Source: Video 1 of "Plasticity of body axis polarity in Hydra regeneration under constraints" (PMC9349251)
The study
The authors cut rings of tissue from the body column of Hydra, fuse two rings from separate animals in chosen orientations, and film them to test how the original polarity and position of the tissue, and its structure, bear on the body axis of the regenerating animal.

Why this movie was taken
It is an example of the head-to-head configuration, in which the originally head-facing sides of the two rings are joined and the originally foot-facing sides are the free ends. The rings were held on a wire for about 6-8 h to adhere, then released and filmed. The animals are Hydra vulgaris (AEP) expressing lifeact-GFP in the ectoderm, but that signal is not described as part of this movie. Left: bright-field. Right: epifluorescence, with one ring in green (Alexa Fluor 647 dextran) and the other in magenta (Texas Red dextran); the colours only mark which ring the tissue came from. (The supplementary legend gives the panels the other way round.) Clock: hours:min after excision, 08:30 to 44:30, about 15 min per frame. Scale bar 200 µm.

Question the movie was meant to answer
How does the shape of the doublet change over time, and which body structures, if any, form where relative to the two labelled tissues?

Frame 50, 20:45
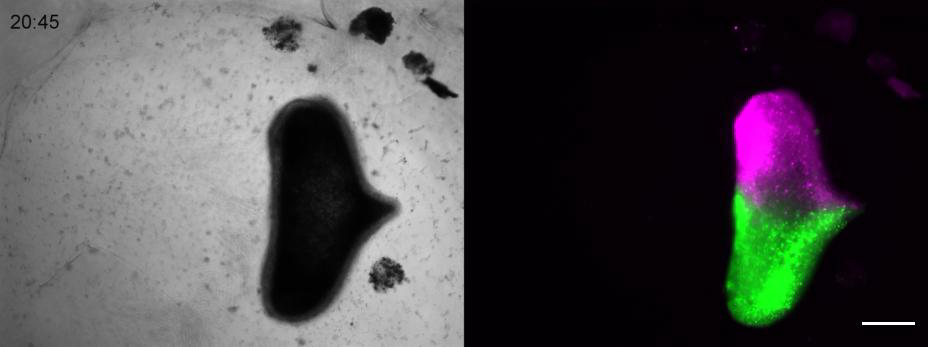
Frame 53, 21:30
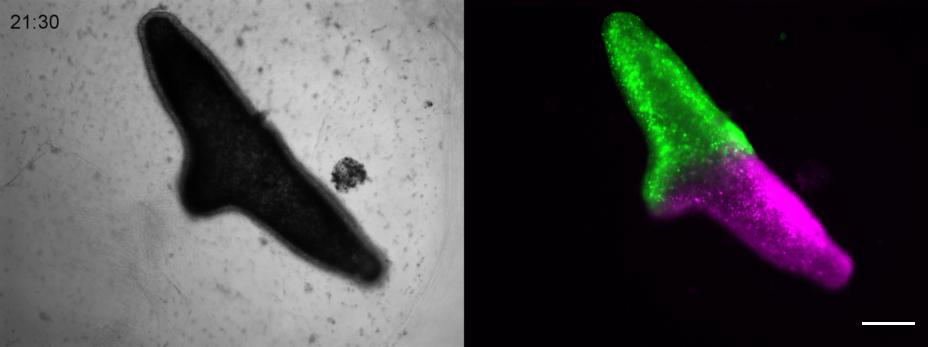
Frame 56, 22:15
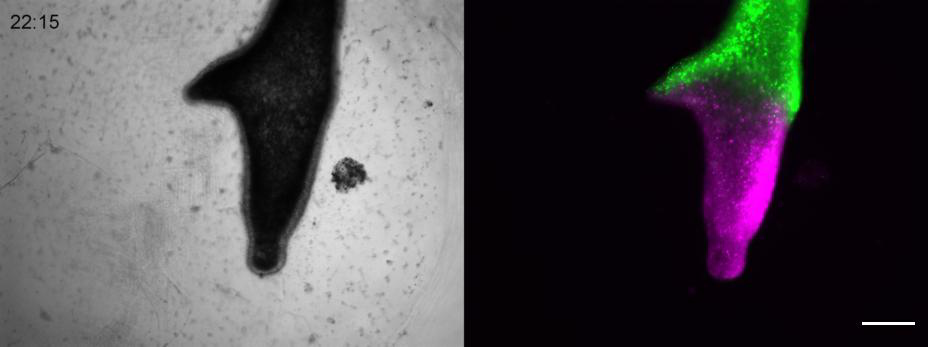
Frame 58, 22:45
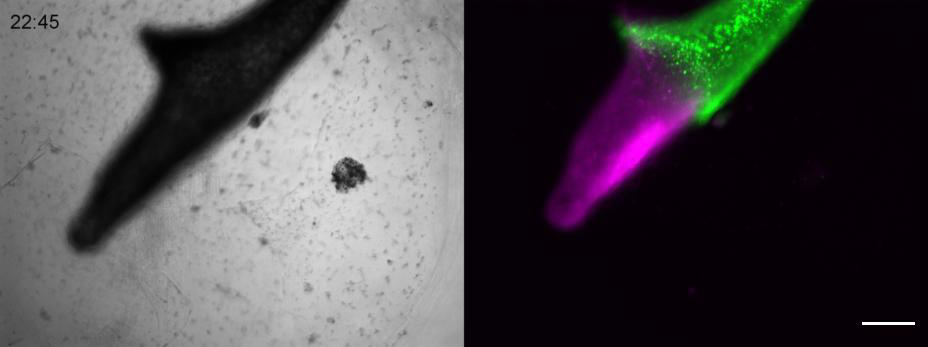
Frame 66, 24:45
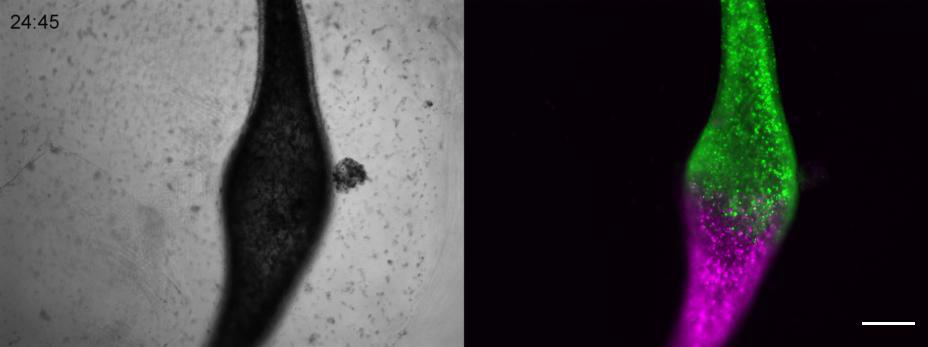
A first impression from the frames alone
A new axis forms at right angles to both inherited axes, which should require local fibre reorganization. The frames show the ring boundary running out into the arm, each ring supplying one flank, while both original columns persist. In intact body column, ectodermal fibres run along the axis (established knowledge). Aligned rings joined end to end would have roughly parallel fibres across the seam, so a lateral arm with its own axis implies that fibres turn into it and that disordered or branching points form at its base. Actin is not shown, so this is inference. It asks whether polarity overrides fibre alignment or a pre-existing fibre defect invites the head.

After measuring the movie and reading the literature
Sideways Hydra head re-aims its muscle fibres
When two Hydra body rings are joined by their head sides, a head can grow sideways from the seam with tissue from both rings, and the one movie of the paper that shows the muscle-like actin fibres in such a case already shows them bending into the outgrowth.

What is untested comes first. Movie 1 shows no actin, nothing was perturbed and Wnt3 was not imaged, so why the fibres turn, and that they do so in this animal, are inferences.

The observation holds in this one doublet. Two Hydra rings joined by their head-facing sides grow a sideways arm at the seam. The dye boundary reaches within 50 µm of the detected arm tip in 44 of 60 usable frames, where only about 5% of the outline lies as close; it misses by more than 75 µm in 12 of 60, unchecked one by one. One ring supplies each flank and both columns persist. The right angle is rough, as foreshortened views give much lower values. The bump starts at about 13:00-14:15, earlier than the first reader said.

Movie 9, the only movie opened that shows actin with a middle head, tests the interpretation. Before the bump, fibres in the upper quarter of the seam stand at 73-84 degrees to it in 8 of 8 frames. After it appears, fibres in that quarter, which carries the outgrowth, stand at 38-63 degrees in 8 of 8 frames, while the opposite quarter stays at 64-75 degrees. So the turn is local. The sample rolls, so the same tissue was not followed, and projection on a bulge may exaggerate it. Four movies with an end head show no side arm.

Some results cut against a clean "polarity first" story. The Movie 9 seam has an early gap with deviating fibres (frames 8-12), and a mild deviation precedes the obvious bump (frames 57-58). The authors' wire barrier at the seam leaves middle heads in most of 28 doublets. But the seam is orderly again in frames 16-25, and gap and arm cannot be linked. My defect count was too noisy to use, and I withdraw ring-to-ring angles because bending explains them.

The paper already reports this. Figure 1C is this movie. Figure 5A,D and the Movie 9 legend show fibres turning into the arm and a de novo +1 defect with two -1/2 defects. The text compares it with budding and says signalling probably leads. Fibre reorientation in a perpendicular bud was published in 2017.

Verdict: observation confirmed in 1 doublet, interpretation supported in 1 of 1 doublet with imaged actin, already in the source. Whether imperfect fusion sets the position around the seam remains open.

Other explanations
(1) A fibre irregularity or incomplete fusion already at the site invites the head: about 20%. For: an early gap at the Movie 9 seam with locally deviating fibres, one quarter each in frames 8, 10, 12 (34, 55, 65 deg; 34-58% of pixels under 45 deg); a milder deviation next to the future bump in frames 57-58 (57-58 deg), just before it is obvious; and the authors' Fig. S4C,D, where a wire placed at the seam leaves a middle head in about 79% of 28 (read off the bar). Against: by frames 16-25 every quarter is at 73-83 deg, so the gap was repaired on that face; gap and arm cannot be linked because the sample turns; the wire also limits contact signalling. (2) Fibres already pointed outward at release: about 3%; against it, a check on the visible face. (3) A passive fold that keeps fibre direction: about 3%; it persists and bears tentacles. (4) An ordinary bud beside the seam: about 5%; the seam meets the tip in 44 of 60 frames, and 85 of 145 H2H doublets put the head in the middle.

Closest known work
Nearest: PMC9349251 (source, opened), same system, same claim, actin images. PMC5576072 (opened): Hydra bud at a right angle to the parent; ectodermal processes keep parental alignment to stage 2, reorient from stage 3, with a triangular area at the base; same fibre behaviour, in a bud rather than fused rings. PMC11740953 (opened in part): compression gives extra heads with extra +1 asters and compensating -1/2 defects; different trigger. PMC11925399 (opened in part): strain focusing at defects; cites Wnt-induced +1 defects in budding and grafts; fragments, not doublets. PMC8872179 (opened in part): in folded strips the head forms at an early aster, along inherited fibres. Left as new: only the per-quarter numbers, no new biology.

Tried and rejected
Winding-number defect count, Movie 9: 12-20 clusters in visibly parallel frames 8-56; the control aster (Movie 8 frame 1) gave a +1 only at radius 50-80 px. Rejected for defect timing and charge, although +1/2 and -1/2 pairs recur at the bump. Ring-to-ring direction difference: 2-10 deg early and 22-32 deg in frames 66, 74, 78, 80, but only 6-7 deg in frames 57, 58, 60 and 16 in 62, and frames 50, 54, 59, 70 give 48-74 deg from a thin limb; body bending also produces it, so I withdraw it as evidence for fibre turning. First quarter test (part B) was invalid because the seam contour followed the tissue rim; a check replaces it. Principal-axis angles in Movie 1 fail for foreshortened or cropped rings. The early gap could not be tracked to the arm.

